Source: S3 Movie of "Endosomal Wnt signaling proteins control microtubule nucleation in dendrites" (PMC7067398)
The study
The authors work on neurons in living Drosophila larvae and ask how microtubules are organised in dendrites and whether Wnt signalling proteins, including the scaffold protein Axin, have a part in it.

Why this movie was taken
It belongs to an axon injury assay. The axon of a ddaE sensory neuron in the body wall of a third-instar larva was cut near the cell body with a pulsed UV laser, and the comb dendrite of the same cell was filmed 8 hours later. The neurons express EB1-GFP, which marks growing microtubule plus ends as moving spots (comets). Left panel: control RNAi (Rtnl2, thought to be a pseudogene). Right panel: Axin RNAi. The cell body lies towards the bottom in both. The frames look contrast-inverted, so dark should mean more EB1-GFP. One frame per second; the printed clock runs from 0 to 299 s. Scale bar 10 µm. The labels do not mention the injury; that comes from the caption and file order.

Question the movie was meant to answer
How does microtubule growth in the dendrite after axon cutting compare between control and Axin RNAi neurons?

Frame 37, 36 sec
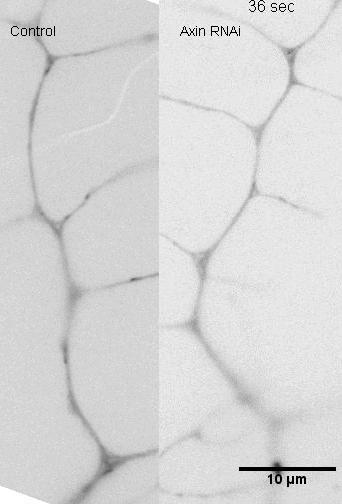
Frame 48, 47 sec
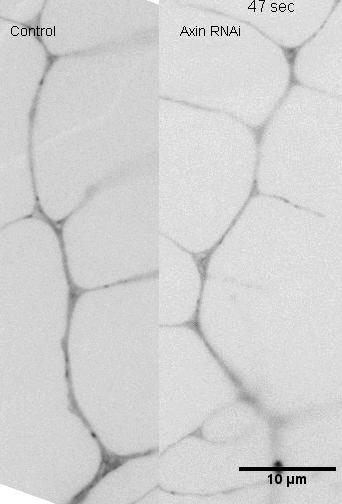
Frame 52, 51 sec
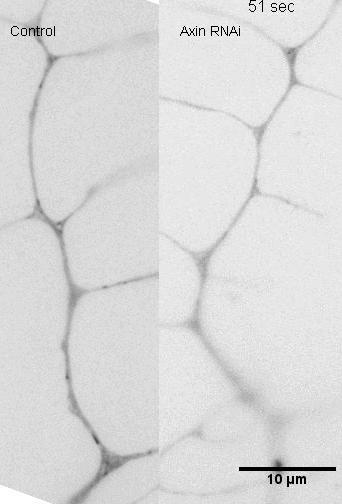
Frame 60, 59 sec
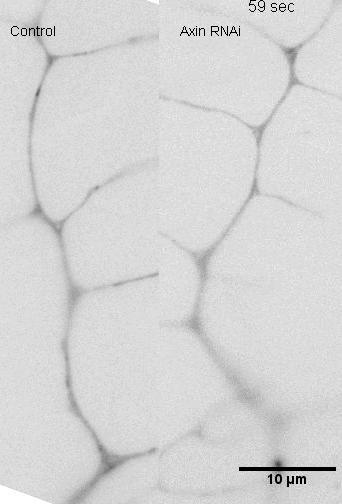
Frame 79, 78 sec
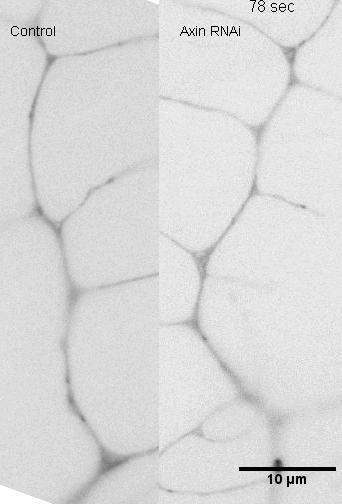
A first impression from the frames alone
Some slow, long-lived outward EB1-GFP comets may be growing minus ends, not plus-end-out microtubules. The notes read every outward comet as a plus-end-out microtubule. Several are slower and last longer than the inward comets. The control side-branch end covers about 4-5 µm over more than 70 s (about 0.06 µm/s). The Axin RNAi side-branch end covers about 3 µm in about 65 s (about 0.05 µm/s), and its third mid-trunk end lasts about 80 s at about 0.06 µm/s. Most inward trunk comets run near 0.1-0.13 µm/s. Work on Drosophila dendrites has described slow, persistent, Patronin-dependent minus-end growth that EB1 can mark, directed outward in a minus-end-out array. If that applies here, outward comets are not all polarity errors, and the '3 of 11 outward' figure after Axin loss could reflect altered minus-end growth. The separation by speed is incomplete: the control lower-trunk outward end runs near 0.1 µm/s for much of its track, as a plus end would.

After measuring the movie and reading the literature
Fast outward comets ordinary; slower outward ones exist
In two injured nerve cells, the outward-moving spots that were flagged grow at speeds not distinguishable from the inward ones and are best read as ordinary microtubule plus ends, but five fainter outward spots moved about six to seven times more slowly and may be growing minus ends, which was not tested.

The deciding test, a Patronin marker or knockdown, cannot be run on these movies, so the identity of every end below is inferred.

Microtubules in Drosophila dendrites mostly point their minus ends away from the cell body, so most EB1 comets run inward. An outward comet may be the plus end of a reversed microtubule or a growing minus end of a correctly oriented one. The first reader proposed the second for several outward comets because they seemed slow and long-lived.

I traced trunk and branches in both neurons and made kymographs. The named comets are real and move about as stated: 0.063 µm/s in the control side branch, 0.054 in the Axin RNAi side branch, 0.074 in the control lower trunk. The contrast with inward comets was not confirmed: ten fast outward segments have median 0.075 µm/s against 0.092 for 26 inward tracks (p=0.16), and track times are 28.5 against 48 s (p=0.27). The outward median is 19% lower and the sample is small, so equality is not proven. Ten of 11 inward branch tracks run at 0.047-0.096 µm/s. Comet shape does not separate plus from minus ends. Ordinary plus ends remain the best reading.

The kymographs also hold a slower class. Five faint tracks, all outward, move at 0.010-0.014 µm/s for 75-269 s: one in the control, four in the Axin RNAi cell. The velocity peak disappears when time is shuffled, and image shift is about a tenth of a micron against 1.0-2.8 µm of travel. An unguided scan favours outward in 7 of 12 segments, strongly in four, and inward in five. Minus-end growth is the likeliest cause; sliding, slow transport or very slow plus ends are not excluded, and intermediate speeds exist.

In the uninjured S2 movie, all four slow tracks in the Axin RNAi cell go outward, but four of six in the control go inward. That counts against outward direction being a rule.

The source paper scored comets by direction, with no speed criterion in the passages read. Its Fig 3B plots slow outward lines in both control and Axin RNAi kymographs without remark, and it cites the authors' earlier report of Patronin-mediated minus-end growth. I could not open that report, so rates were not compared. A worm study describes slow outward spots of the Patronin homologue.

So the proposal is not supported for the comets named. The slow class is probably a known phenomenon. Whether Axin loss makes it commoner rests on two cells per genotype and is untested.

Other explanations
Named comets: (1) growing minus ends, as the finding says, about 10%. Against: speed overlap, no longer track time, and a slower outward class in the same cells. (2) Mixed, e.g. the stop-and-go Axin mid-trunk end starts as a minus end and a plus-end comet follows on the same path, about 10%; not excluded.
Slow class: (3) outward sliding or slow transport of a microtubule or EB1-bearing particle, about 22%. For: the three Axin upper-trunk tracks move at nearly one rate. Against: stationary spots and branch points coexist with them. (4) Very slow plus ends, about 18%. For: an inward comet slowed to 0.012 µm/s, and 4 of 6 slow tracks in the S2 control move inward. Against: 5 of 5 outward in the main movie. (5) Drift, registration or focus, about 5%. Against: shift at most 0.11 µm against 1.0-2.8 µm of travel.

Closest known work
Nearest paper opened: PMC9714909 (passages). C. elegans PVD dendrites have occasional anterograde PTRN-1 puncta slower than plus ends, possibly minus-end growth, not overlapping EBP-2 'as was the case in Drosophila' (citing Feng et al. 2019). Same: slow, outward, rare. Differs: organism, marker, no axotomy, no Axin.
Feng et al. 2019, J Cell Biol 218:2309 (PMC6605808), 'Patronin-mediated minus end growth is required for dendritic microtubule polarity': tried, not in the open collection; its speeds were not checked.
PMC6438692 (passages): Patronin RNAi in ddaC neurons RAISES anterograde EB1 comets to 48% or 19%; read there as plus-end-out. Differs: class IV, uninjured. It goes against fast outward comets needing Patronin.
PMC7067398 (source, passages): outward comets scored as plus-end-out.
Left as new: only that slow outward EB1 tracks are seen 8 h after axotomy in one control and one Axin RNAi cell.

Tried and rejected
Drift or stretching as the cause of slow tracks. Shuffled-time null (slow peak absent) and off-dendrite null (weaker). Lifetime separation of outward from inward comets (not found). Comet tail as a plus/minus test: dropped, since it trails any growing end. Windowed slow-line counts (out/in 19/14 injured control, 53/10 injured Axin, 21/26 uninjured control, 30/7 uninjured Axin) use overlapping, non-independent windows that include parts of fast comets: pointer only. Axin RNAi left branch too noisy. Nine literature searches gave no open text with minus-end speed in these neurons.

